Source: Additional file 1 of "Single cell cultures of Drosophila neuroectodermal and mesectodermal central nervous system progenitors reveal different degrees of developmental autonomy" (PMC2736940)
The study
The authors take single progenitor cells from defined positions in Drosophila embryos at the early gastrula stage (about stage 7/8), before their first post-blastoderm division. They grow each one alone in culture medium on glass and compare its lineage with the lineages known from the intact embryo, to separate cell-autonomous properties from effects of outside signals.

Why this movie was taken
It follows one lineage from the ventral midline (mesectoderm) in vitro. It is a single-panel greyscale recording with no fluorescent marker mentioned; the genotype of this culture is not stated. The authors judge cell type by shape: neurons have small round cell bodies and long fibres, glia are flat with elongated extensions. Midline progenitors are about 12 µm across; there is no scale bar. Time-lapse cultures were kept at about 22°C. The printed clock reads 19:15:33 at the start and 03:51:29 at the end, so it passes midnight; the number of days elapsed and the frame interval are not stated.

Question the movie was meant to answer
How does a midline lineage develop when isolated from the embryo, and what shapes and fates do its cells show over time?

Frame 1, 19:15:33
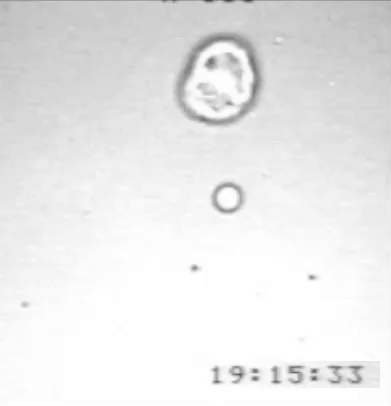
A single midline progenitor, or possibly its first progeny, sits on glass with no tissue around it. In the embryo, mesectoderm cells lie between mesoderm and neurectoderm, meet at the ventral midline as the mesoderm invaginates, and follow a programme governed by the transcription factor Single-minded. After an early, nearly synchronous division, most lineages there stay small: midline precursors yield pairs of neurons, the median neuroblast makes a larger clone, and other cells become midline glia that ensheath the commissures. Neighbours normally supply Notch, Hedgehog and EGF-receptor signals, the last supporting glial survival. Isolation removes those contacts, so whatever division, fibre growth or flattening follows must come largely from the lineage's own programme, plus whatever the medium provides.

For now the lineage is undifferentiated: the cell body is compact, bright-edged and thick, barely spread, with no fibre or flat extension. It is slightly pear-shaped, with granular cytoplasm gathered in two regions separated by a clearer zone. That could reflect a central nucleus or spindle area displacing organelles, or two daughters still pressed together; no cleavage furrow settles it. The small, smooth sphere nearby, about a third as wide, shows no internal structure and is probably a yolk or lipid droplet or a cell fragment, not a sister cell.

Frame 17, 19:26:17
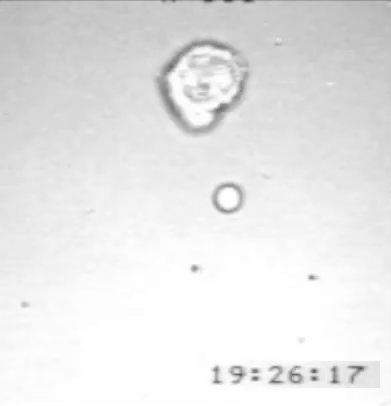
The isolated cell is now actively deforming its cortex and shifting slightly on the glass, with no tissue to pull on it. Over about 11 minutes its rounded pear shape keeps changing orientation, then becomes angular. In the last few minutes a blunt, clear lobe pushes out on the side facing the droplet, bounded by a notch on one flank, while another part of the margin roughens. The droplet stays put, so this is cell movement, not drift.

The lobe contains almost no granules, which fits cytoplasm pushed into a bleb-like bulge by actomyosin contraction; an actin-driven protrusion beginning to grip the glass is also possible. The notch is one-sided, so it is not evidence of cytokinesis. The granular cytoplasm has meanwhile rearranged from two separate patches into a rounder mass around a paler centre, perhaps organelles packed around a nucleus. That weakens the earlier two-daughters reading without excluding it. Nothing yet indicates neuronal or glial fate.

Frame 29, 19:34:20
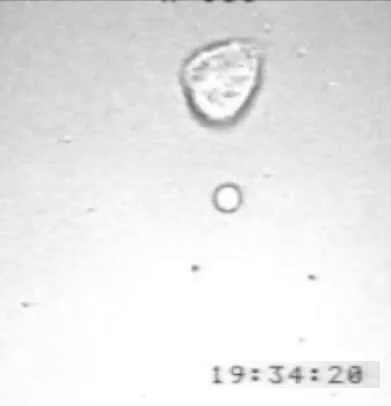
The progenitor keeps contracting and relaxing its cortex without settling on a front. The clear lobe that faced the droplet is gone within about 80 seconds and the flank notch soon smooths out, leaving a rounded margin. Such quick reversal favours a bleb, retracted as actin and myosin reassemble beneath the membrane, over a protrusion gripping the glass. Deformation then moves elsewhere: a pointed flank appears briefly, the cell rounds up by 19:31:39, then thin-edged corners form at its flanks, and it ends roughly triangular, with a ruffled corner on the side away from the droplet. It has shifted only a fraction of its width, so adhesion is probably weak.

Granules separate into two groups around 19:30, then regroup differently, without a lasting boundary or deepening furrow. Their two-part arrangement is therefore poor evidence for two daughters, and more likely reflects cytoplasm stirred by the moving cortex, perhaps around a nucleus. Division is not visible, nor is any stable fibre or glia-like flattening.

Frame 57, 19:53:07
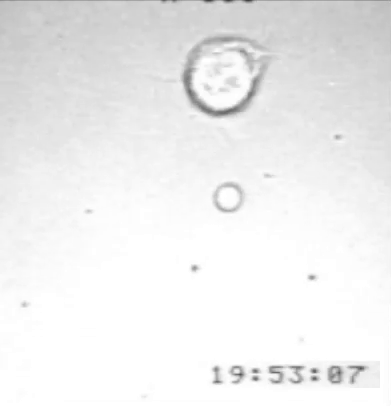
The cell is now probing the glass with thin, probably actin-driven protrusions rather than only blebbing. By 19:37 a ruffled, thin margin spreads along one flank and around the side away from the droplet, while the thick granular body rounds up behind it. Fine spikes, probably filopodia, follow: one reaches out opposite that flank at 19:39, and from 19:43 the first flank tapers into a hair-like process. When that flank rounds off at 19:47, a faint thread stays outside it, as expected of a retraction fibre or a filopodium stuck to the glass, and the flank is pointed again by 19:50. At 19:53 the taper has switched to the opposite flank.

Adhesion therefore seems to be strengthening locally, though the cell barely travels. The thin margin recurs on the side away from the droplet, hinting at a loose polarity. These short-lived spikes are not neurites, and the thin margin is too changeable to indicate glia. No furrow or daughter appears.

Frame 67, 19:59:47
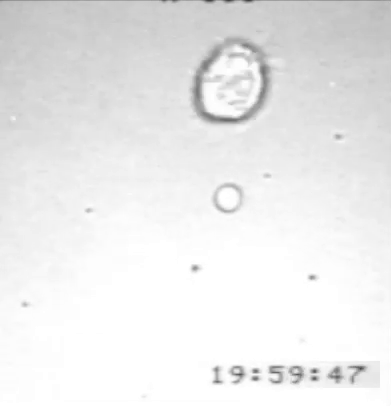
The progenitor has pulled in its thin protrusions and returned to whole-cortex contraction, so its grip on the glass was transient. The tapered flank retracts within about 80 seconds, and by 19:54:25 a clear, granule-free lobe bulges toward the droplet between shallow notches. By 19:55:48 the lobe has merged into a rounder outline. This repeats the earlier pattern and again fits a bleb, with cytoplasm pushed through a locally weak cortex that then reassembles. A thinner shoulder shows near the same side at 19:58:29, but it too is gone by 19:59:47, when the cell is a compact oval, narrower away from the droplet.

Faint threads beside the flank that had tapered are probably retraction fibres, so some contacts outlast the protrusion. My suggestion that adhesion was strengthening now looks too strong. The granules gather centrally, then spread and regroup. Rounding could precede mitosis, but it does not last, and no furrow, neurite or glia-like flattening appears.

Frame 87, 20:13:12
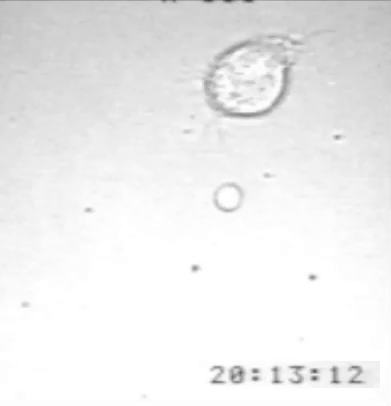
The progenitor has switched back from cortical contraction to spreading, and is now gripping the glass well enough to shift its body. It is still a smooth, compact oval at 20:01:10. By 20:03:51 a thin margin has spread on the side away from the droplet, and by 20:06:32 ruffles extend around one flank. Fine spikes, probably filopodia, lengthen from the opposite far corner by 20:09:13 and persist there, though they keep changing shape.

Between 20:11:54 and 20:13:12 the ruffled flank largely pulls in, leaving faint threads that are probably retraction fibres. The body now lies roughly a fifth of its width nearer the spiky corner, while the droplet has not moved. Actin-driven protrusion at one corner with release at the opposite flank would explain this.

The return of protrusion on the far side strengthens the earlier hint of loose polarity. The longest thread is still too fine and changeable to call a neurite, and no furrow is visible.

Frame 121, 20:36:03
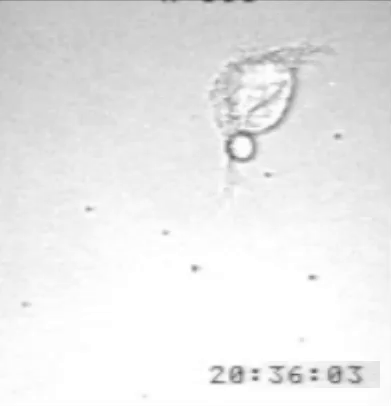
The progenitor has become roughly bipolar, and its new process captures the droplet and hauls it in. Fine filopodia-like threads splay toward the droplet at 20:19:57. By 20:25:19 a broader process grows from that corner, and by 20:28:00 its tip has almost reached the droplet. Within the next four minutes the droplet moves about half a cell width toward the cell, and by 20:36:03 it abuts the body. Membrane stickiness coupled to rearward-flowing actin would explain this; process shortening is less likely, since a thin extension still reaches beyond the droplet. The droplet can no longer serve as a fixed reference.

The opposite spiky corner lengthens into a frayed bundle, so protrusion is now sustained at both ends, probably with firmer adhesion. These could be migratory processes as easily as early neurites or glial extensions. An oblique line of granular material inside the body by 20:36:03 may be aligned organelles, a surface fold or a forming cell boundary; no furrow indents the outline.

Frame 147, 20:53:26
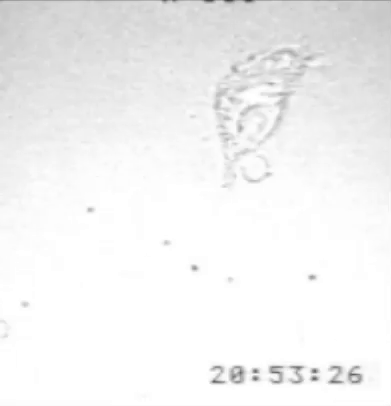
The progenitor is stretching along its two-process axis, so its grip on the glass now looks sustained. The process on the droplet side thickens from a faint thread into a knobbly strand by 20:44 and persists past 20:50. It shortens by 20:53 as the body tapers into its base, perhaps because the anchored process pulls cytoplasm after it. The opposite end broadens into a thin-edged lobe with fine spikes. The body looks flatter at 20:53, with an oval outline inside that may be the nucleus, but this frame is more brightly exposed than its neighbours, which fades the cell's edges, so the flattening is uncertain.

The droplet is not retained: it slips about one droplet diameter outward, so the earlier capture was reversible. Its dark rim fades between 20:41 and 20:44. The rim had faded in the same way before the process reached it and darkened again when it was hauled in, so a change in its height or focus explains this better than leakage from a fragment.

The oblique line of granules recurs but changes its angle and never indents the outline, so it is not evidence of a new cell border. Any flattening would not by itself establish glial fate.

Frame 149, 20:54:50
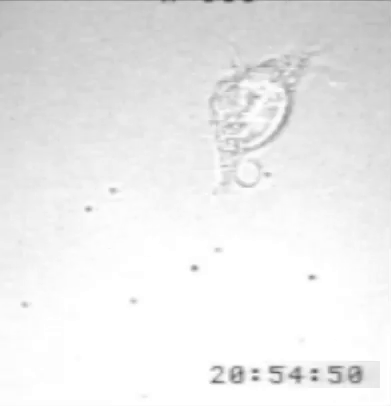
The progenitor keeps its stretched, bipolar form, with tension shifting between its two attached ends. In under 90 seconds the lobe away from the droplet narrows into a frayed, granular strand, while the flank between the two processes shows a smooth, convex, strongly shaded edge. Cortical tension drawing cytoplasm back into the body would explain this. The brighter exposure at 20:53 had weakened the cell's edges, however, so much of the apparent thickening may not be real, and this is not good evidence that the cell is rounding up. The process beside the droplet keeps its place, with its tip slightly farther out, and faint threads near the lobe are probably retraction fibres.

The oval that might have been the nucleus is not visible now, while a rounded outline lies among granules at the opposite flank; either the nucleus shifted or that identification was wrong. No spindle or furrow is visible.

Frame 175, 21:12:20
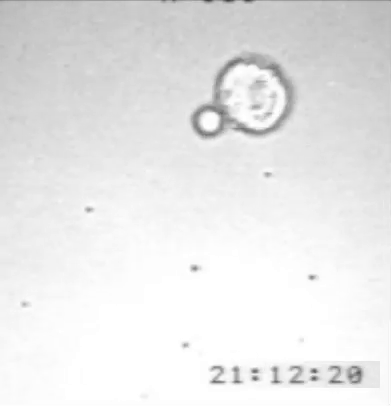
The progenitor has abandoned its spread, bipolar form and rounded into a near-sphere, the strongest candidate yet for entry into mitosis. The change is gradual, then fast. At 21:03 the process on the droplet side is still reaching outward as a knobbly strand, even while the body becomes more compact. By 21:05:41 one flank is smooth and thick-edged, and by 21:09:39 both processes are thin remnants beside a bulging body. Within the next three minutes both disappear, leaving a continuous, bright-edged outline.

In other dividing animal cells, including Drosophila S2 cells, adhesions are dismantled while Rho-driven actomyosin and Moesin stiffen the cortex, making room for a spindle. The granule-ringed grey zone inside could be a nucleus or spindle area, but neither chromosomes nor a furrow is visible. Failing health or simple detachment remain alternatives.

The droplet crossed the process by 21:03 and was drawn against the body, so its membrane contact outlasted the process. The processes were therefore transient, not early neurites or committed glial extensions.

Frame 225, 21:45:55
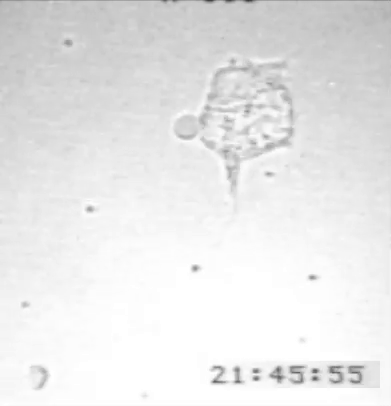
The progenitor probably divides soon after rounding up, so the rounding is best read as mitotic. It is still a single near-sphere at 21:13:44. By 21:17:42 its granular cytoplasm lies in two grey masses on either side of a clear band, as expected when a spindle separates its poles. A notch then indents one flank, and by 21:21:46 both flanks pinch inward, leaving a waist about half the former cell width between two lobes. An actomyosin ring closing between separated chromosomes would do this within these few minutes. Without a chromosome or membrane marker, two existing cells rounding against each other cannot be wholly excluded.

The presumed daughters do not part. One flattens first while the other stays thick, and by 21:27 the waist has filled in, as it would if the two re-adhered. In a companion midline culture of this study, daughters also stay attached after dividing. A clear bleb comes and goes beside the droplet around 21:23.

The pair then respreads with ruffles and fine spikes. Threads extend from two corners; only one matures, thickening from a hair at 21:35 into a tapered, granular process about two-thirds of a body width long. Cytoplasm, and probably microtubules, have followed an initial actin-rich protrusion. A line ending in a marginal notch at 21:40 probably marks the daughters' border. No fate is evident.

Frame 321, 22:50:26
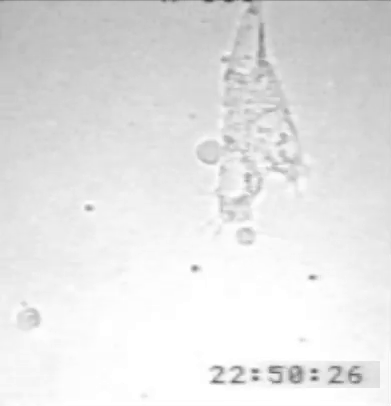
The lineage is stretching into a long, flat form gripped at both ends, and its interior is sorting into what look like three cells. At the end away from the process, spikes give way to a tapered extension that leaves the field by about 22:13, then widens into a thin sheet with one thickened edge, probably bundled cytoskeleton or a fold. Actin-driven advance with firmer adhesion would explain this. By 22:11 a bounded, clear compartment sits near the base of the granular process, another clear zone lies toward the far end, and a third, larger territory lies along the flank. Curved borders between them come and go with each change of shape.

Three territories would require one more division than the furrow just seen. No second rounding or furrow is visible, so it was either missed within this flat mass or happened before recording; folds could also mimic borders.

After 22:46 the granular process swells into a broad, blunt lobe as a clear, granule-free oval enters it. This is probably a nucleus moving into the process with its cytoplasm, although a vacuole is possible, and it sets this unit off from the rest by a deep cleft.

Flat elongation resembles the authors' glial criterion; no small round cell body with a long fibre is present. Earlier reversals make a fate call premature.

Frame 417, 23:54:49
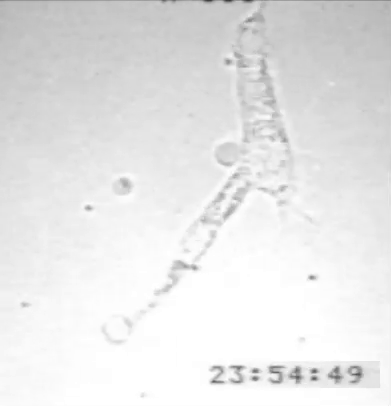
The lineage now looks like a short chain of three elongated cells. The clear oval that entered the process behaves as a nucleus should: it stays oval and ringed by granules while moving outward by roughly a cell width. By 23:22:38 it sits in a spindle-shaped cell joined to the rest by a narrow neck, and two similar clear ovals lie in the main mass and its far end. Only one furrow has been seen, so a second division must have escaped notice if all three are cells; without visible membranes a multinucleate cell or vacuoles cannot be excluded.

The outer cell leads with a branched tip at 23:11, refined to one hair-like process that lengthens to 23:44 and is granular and beaded by 23:54. Actin-driven advance, with nucleus and cytoplasm following, would explain this order. The ring at its tip is probably drifting debris, not a growth cone.

Flat, elongated shapes now persist for an hour, strengthening the glial reading. The neck refills with granular cytoplasm, so the cells have not separated.

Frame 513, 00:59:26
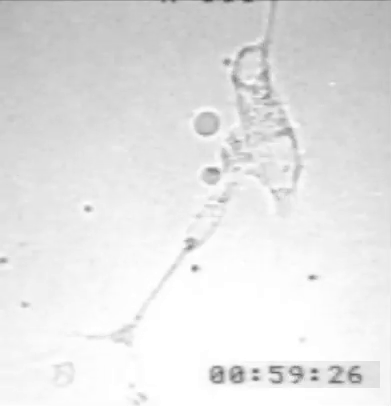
The outer cell now behaves as a separate unit: it draws its body back toward the rest of the lineage while its tip stays anchored, leaving a thin process. The neck thins to a thread by 00:37:52. The clear oval, probably the nucleus, then reverses its outward course and by 00:59:26 lies close to the main mass. The tip barely moves, so the process lengthens by body withdrawal rather than tip advance. Contraction, perhaps with microtubules guiding the nucleus, could drive this; elastic recoil of the stretched connection is also possible.

The straight process ends in a small triangular spread with a fine spike, resembling a growth cone. The old ring has left, confirming it was debris. This shape makes a neuronal fate plausible and weakens the glial reading for this cell, though a bipolar glial or migrating cell could look similar.

At the opposite end, a rounded clear outline has also moved inward beside a thin thread leaving the field, perhaps a second cell withdrawing. The middle stays broad and flat, its cell borders unresolved.

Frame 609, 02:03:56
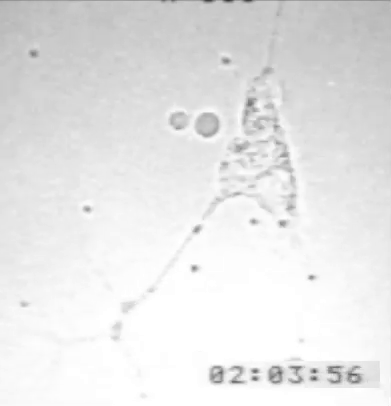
The lineage is gathering its cell bodies into one cluster while its long processes stay anchored. The outer cell's clear oval, probably its nucleus, continues inward and reaches the main mass as a rounded body by 01:31:38. Its borders fade against the mass around 01:42, but it is outlined again at the base of the process between 01:51 and 02:02, so it remains a separate unit pressed against its neighbours. At the opposite end another body also draws inward, leaving a thin fibre behind it. Actomyosin contraction or motor-driven movement along microtubules could pull the bodies in, as could re-adhesion between sister cells.

The process left behind by the outer cell keeps its distal attachment and becomes thin and beaded. Moving cargo would explain the beads, but so would a stretched tether thinning unevenly. By 02:03:56 its triangular tip has split into two swellings, with faint threads radiating outward, probably filopodia or retraction fibres.

Long, lasting fibres on both sides fit a neuronal reading. Midline cells that the authors describe as glial in a companion culture also trail long strands, however, and this cluster stays flat and granular, so glial cells remain possible.

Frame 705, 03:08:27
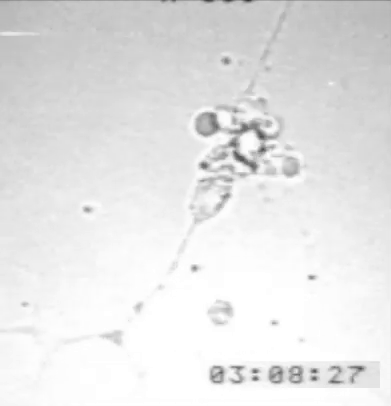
The broad cell between the two fibre-bearing ends is collapsing and blebbing, so one member of the lineage has probably begun to die while its neighbours hold their shape. Until about 02:32 this cell is flat, with a large clear oval, probably its nucleus, and a distinct border against the outer cell. By 02:40 it has pulled in its broad lobe and rounded; by 02:45 it is thick and refractile; and from 02:48 to 03:08:27 blebs and small spheres churn over it without pause. Caspase-driven actomyosin contraction would explain this order. Twenty minutes of blebbing without a furrow argues against mitosis, but necrosis or culture damage cannot be excluded without a marker.

The outer cell is left as an oval body tapering directly into the long process, and a second small oval stands at the base of the opposite fibre by 03:01. These shapes meet the authors' neuronal criterion. In a companion culture, however, midline cells described as glial also became compact with long strands, so fate stays open.

The two distal swellings pull apart. Fine threads radiate from the triangular one, and one runs beyond the field, so my growth cone is better read as a branch point.

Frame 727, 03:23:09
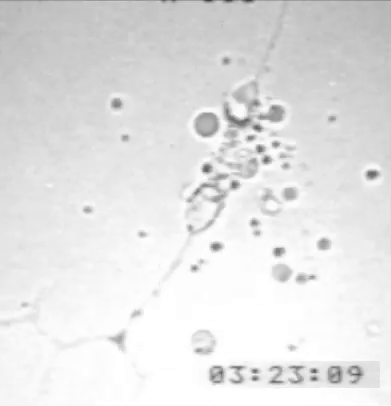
The collapsed middle cell now breaks apart, while the units carrying the two opposing fibres keep their outlines. Dark beads already line it at 03:11:08. Its bright, thick-walled core holds until 03:13:49, collapses by 03:16:30, and leaves many smooth spheres that scatter several cell widths away by 03:23:09. Half an hour of blebbing followed by fragmentation fits apoptosis, in which caspases drive cortical contraction and dismantle the cytoskeleton; necrosis or culture damage cannot be excluded without a marker. In a companion midline culture, a cell described as glial disintegrates into similar particles. In the embryo, some anterior midline glia die because they do not receive the EGF-receptor ligand Spitz from axons, and posterior midline glia all die [PMC3203113]. This cell's identity is unknown.

The second body, tapering into the opposite fibre, now contains a rounded bright inclusion. That inclusion shifts and could be a vacuole, so the cell's health is uncertain. Two fibre-bearing cells remain compatible with neurons, although a glial pair is not excluded. The branched process stays anchored.

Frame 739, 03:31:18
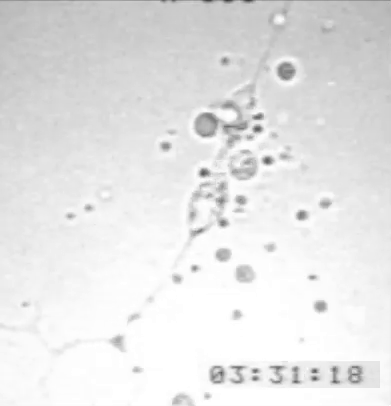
The dying cell has finished breaking apart, and the two fibre-bearing cells stay anchored among its debris. Loose spheres drift off, and by 03:27 their dispersal exposes a narrow strand between the two bodies, probably a residual bridge or stretched remnant of the middle cell. Beside it, an irregular remnant rounds by 03:25:50 into a granular ghost that persists, as expected of resealed membrane swelling with fluid. In the embryo, phagocytes clear apoptotic cells; here nothing removes the fragments.

The body on the branched process is smooth-edged through most of this period. Its margin looks knobbly and interrupted at 03:31, while small spheres lie against it, so adhering debris is the simplest explanation, although blebbing is possible. In the other body, the bright inclusion shifts sideways until it bulges beyond the outline against the large sphere, which favours a vacuole or bleb over a nucleus.

Both fibres stay anchored. Their persistence alone does not show that the cells are healthy, nor whether they are neurons or glia.

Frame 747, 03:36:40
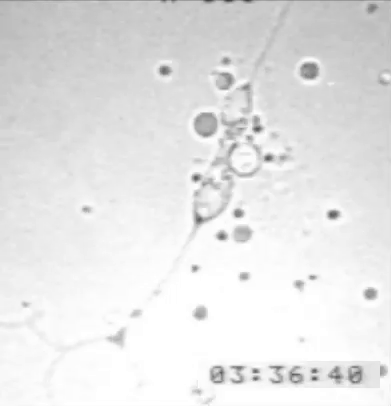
The two fibre-bearing cells look more intact than the fragments around them, which favours selective loss of the middle cell over collapse of the whole lineage. The body on the branched process keeps changing its edge, but has a nearly continuous oval outline at 03:33:59 and again, smoother, at 03:36:40. Adhering debris or reversible blebbing explains the earlier knobbly margin better than degeneration.

The other body sheds or loses its bright inclusion: it lies outside the tapered outline by 03:32:42, shrinks by 03:33:59 and is gone by 03:35:23, which rules against a nucleus and supports a bleb or fluid-filled vacuole. A grey sphere then appears nearby, but could simply be drifting debris.

The granular ghost pales, darkens and then turns clear and thick-rimmed within this short time. Such rapid alternation points to a change in its height or orientation rather than steady loss of its contents. The strand beside it still links the bodies. Both fibres and the branch point hold, consistent with neurons or other process-bearing cells, without proving health.

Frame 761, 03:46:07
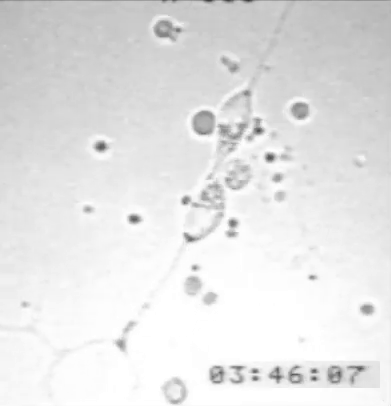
The two fibre-bearing cells show smooth, tapered shapes and draw apart, which supports selective loss of the middle cell. Debris thins around them, and by 03:46 both are near mirror images: a clear zone, perhaps the nucleus or a vacuole, faces the fibre, while granular cytoplasm packs toward the other cell. The strand between them is broad and granular at 03:40 but narrow by 03:46, so it is probably a stretching bridge or trailing process.

The cell on the branched fibre does most of the moving, advancing outward by about a third of its length. The beads along its fibre shift the same way and the triangular branch point narrows, with its branches still in place. Traction from these anchored branches would explain this better than cargo transport alone.

The ghost turns granular again, as it has before. Opposed fibres on compact bodies suit a neuron pair by shape, but the flat, elongated past of these cells also suits glia that have contracted, and neither identity nor sister relationship is proven.

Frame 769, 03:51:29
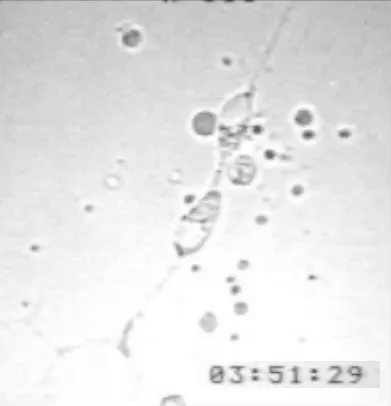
The two fibre-bearing cells keep separating, and again the cell on the branched fibre does most of the moving. It is rounder and lumpy at 03:48:48, then elongates into a smooth spindle by 03:51:29, about a quarter of its length farther out, while its partner stays put. The bridge between them lengthens and thins to a beaded thread, as a membrane tether under tension would. Traction from the anchored fibre fits, though release from the partner could add to it. The partner's granular half now has a ragged margin, so only the moving cell clearly looks smoother.

The branch point narrows into a strand, and the branches fade; thinning under tension is possible, but a focus change cannot be excluded. The ghost clears and refills again, so its appearance tells little about leakage.

At the recording's end, this isolated lineage has made about three cells and probably lost the middle one, leaving two compact cells with opposed fibres. Their shape suggests neurons, but a companion lineage with the same history of elongation, long strands and one death is described as glial. With one division seen and a second only inferred, the lineage tree stays unresolved.

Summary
An isolated midline lineage divides, spreads, and loses one cell with no neighbours to guide it, its shape set by actin-driven protrusion, adhesion to glass and cortical contraction. From 19:15 to 20:00 the compact progenitor blebs and extends only brief spikes. It becomes bipolar by 20:36 and rounds up by 21:12. Between 21:17 and 21:22 its cytoplasm separates into two masses and a furrow pinches both flanks, so it probably divides; the daughters re-adhere and respread by 21:45. By 22:11 the flat mass shows three territories, and by 23:22 three clear ovals, probably nuclei, lie in a chain of elongated cells, implying a second division that was not seen. From about 00:30 to 01:42 the outer cell body withdraws inward while its process tip stays anchored, leaving a long fibre. The broad middle cell rounds at 02:40, blebs from 02:48 and fragments between 03:13 and 03:23, probably dying. Two tapered bodies with oppositely directed fibres separate until 03:51, joined by a thinning strand.

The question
The movie answers this partly. Without embryonic neighbours, the lineage stays small, about three cells, and still divides, elongates, forms long processes and probably loses a cell, so these steps need no contact with other cells, although the medium could contribute. Fate is less clear. Flat, elongated shapes dominate from 22:50 to about 02:36 and resemble glia. The survivors' compact bodies with long fibres (03:08 to 03:51) resemble neurons by the authors' shape criterion. A companion midline culture from the same study, described as glial, has a very similar course: two divisions, three progeny, elongation, long strands, and one cell disintegrating. A glial lineage is therefore at least as plausible as a neuron pair. Shape alone cannot decide, and the second division, the sister relationships and the dead cell's identity are unresolved.

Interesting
The middle cell rounds, blebs for about half an hour and fragments while both flanking cells persist (02:40 to 03:51). This could be programmed death. In the embryo, anterior midline glia survive only if axons supply the EGF-receptor ligand Spitz, and posterior midline glia all die [PMC3203113]; an isolated clone has no such axons. I am confident of the fragmentation, but not of its cause or the cell's identity. A live caspase reporter, a caspase inhibitor and added Spitz, with a glial marker, would test this.

The outer fibre lengthens largely by withdrawal of its cell body from an anchored tip (about 00:30 to 01:42), and the body later moves back outward (03:36 to 03:51). Soma movement may therefore shape fibres as much as tip growth does. I am moderately confident. Nuclear and microtubule labels, with myosin or dynein inhibition and laser cutting of the fibre or bridge, would separate motor pulling from recoil.

The two survivors look like near mirror images, with clear zones facing their fibres (03:46). Division could set this polarity, or tension along the bridge could. The probable division at 21:21 was followed by re-adhesion and hours of shape change, so the link is speculative. Membrane, nuclear and spindle markers followed from the progenitor would show whether fibres emerge opposite a division plane and when the third cell arises.

